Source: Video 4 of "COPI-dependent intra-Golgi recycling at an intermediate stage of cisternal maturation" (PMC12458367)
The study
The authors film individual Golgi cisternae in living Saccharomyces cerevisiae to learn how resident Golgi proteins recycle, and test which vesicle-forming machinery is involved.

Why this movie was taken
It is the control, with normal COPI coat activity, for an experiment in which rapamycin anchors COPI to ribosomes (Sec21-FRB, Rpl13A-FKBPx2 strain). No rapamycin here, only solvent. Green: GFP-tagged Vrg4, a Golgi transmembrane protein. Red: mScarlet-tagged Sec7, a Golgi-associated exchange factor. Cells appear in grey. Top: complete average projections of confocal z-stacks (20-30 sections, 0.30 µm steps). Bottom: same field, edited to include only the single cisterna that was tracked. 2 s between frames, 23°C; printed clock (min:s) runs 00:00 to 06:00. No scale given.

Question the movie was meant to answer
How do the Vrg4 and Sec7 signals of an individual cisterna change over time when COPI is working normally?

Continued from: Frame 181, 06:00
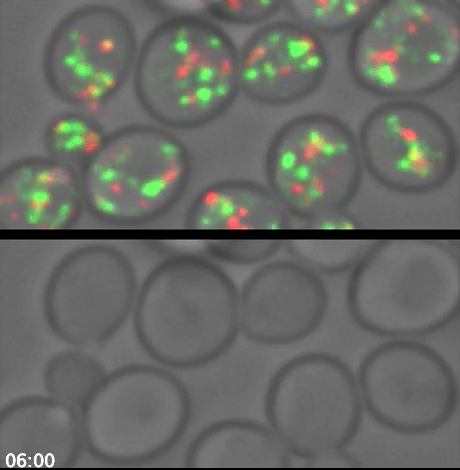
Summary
Yeast Golgi cisternae are separate compartments that mature individually: early ones carry the transmembrane transporter Vrg4, while late ones recruit Sec7 from the cytosol. From 00:00 to 06:00 each cell kept a mixed population, which suggests a steady state in which new early cisternae replace maturing ones. The tracked cisterna appeared with Vrg4 at 02:26, was brightest around 02:42-02:46, and lost Vrg4 by 03:52; Sec7 then took over its site, rose until about 05:02 and fell after 05:26. In the upper-left cell, an isolated Vrg4 cisterna began to gain Sec7 by about 00:40, was almost purely Sec7 at 01:10, held it steadily to 01:54 and lost about half by 02:12. Similar switches appeared in the upper-left cell's bud (01:40-02:08), beside the tracked cisterna (03:08-03:30) and in the small upper cell (03:40-03:54). Many other mixed signals formed and reversed within seconds as cisternae met and parted. Neither vesicles nor COPI are visible here.

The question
The movie answers this well for one cisterna. Vrg4 came first and stayed, with fluctuations, for about 85 seconds (02:26-03:52). Sec7 was first detectable at 03:46, the two overlapped for about ten seconds, and Sec7 then remained for about 90 seconds (03:58 to about 05:30). Earlier work reports about 1-3 minutes for each phase (PMC4758959). The edited view shows Sec7 only at 03:46 and 03:58-04:02; the rest of the Sec7 phase comes from a punctum at the same site in the full projection, so its identity is very probable rather than proven. Other cisternae show the same order, with overlaps of roughly 15-30 seconds. COPI's contribution cannot be read from the control. In the matching rapamycin movie (Video 5) the tracked cisterna also exchanged Vrg4 for Sec7, with both present on and off from about 04:38 to 05:00, so Vrg4 loss alone does not prove COPI-dependent retrieval. That is one cisterna; earlier anchoring of COPI to mitochondria left Vrg4 in place in many structures (PMC4758959).

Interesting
1. Cisternae in one cytoplasm mature out of step: a neighbour of the tracked cisterna switched at 03:08-03:30 while the tracked one stayed Vrg4-positive. Timing may be set locally by each cisterna's membrane composition. I am fairly sure of the asynchrony, not its cause. Tracking many cisternae per cell with an Arf1 or PI4P sensor could test this.

2. Early and late cisternae repeatedly overlap and part; the rightmost cell held a mixed structure, on and off, for over a minute before 02:48. Such contacts could permit direct exchange, or reflect crowding or projection. Confidence in function is low. Fast super-resolution imaging and photoconverted Vrg4 could show whether material transfers.

3. Sec7 signal recurs at bud necks. The small cell below the upper-left cell is its bud, joined by an open neck; faint Sec7 lies in that neck (01:08-01:24 and 05:18-06:00), and Sec7 also sits at the lower neck of the tracked cisterna's cell around 05:00-05:30. Late Golgi may be moving into the bud or be held there, as Myo2-dependent transport would predict. The position is clear; the mechanism is a guess. A septin marker and a myo2 mutant would test it.

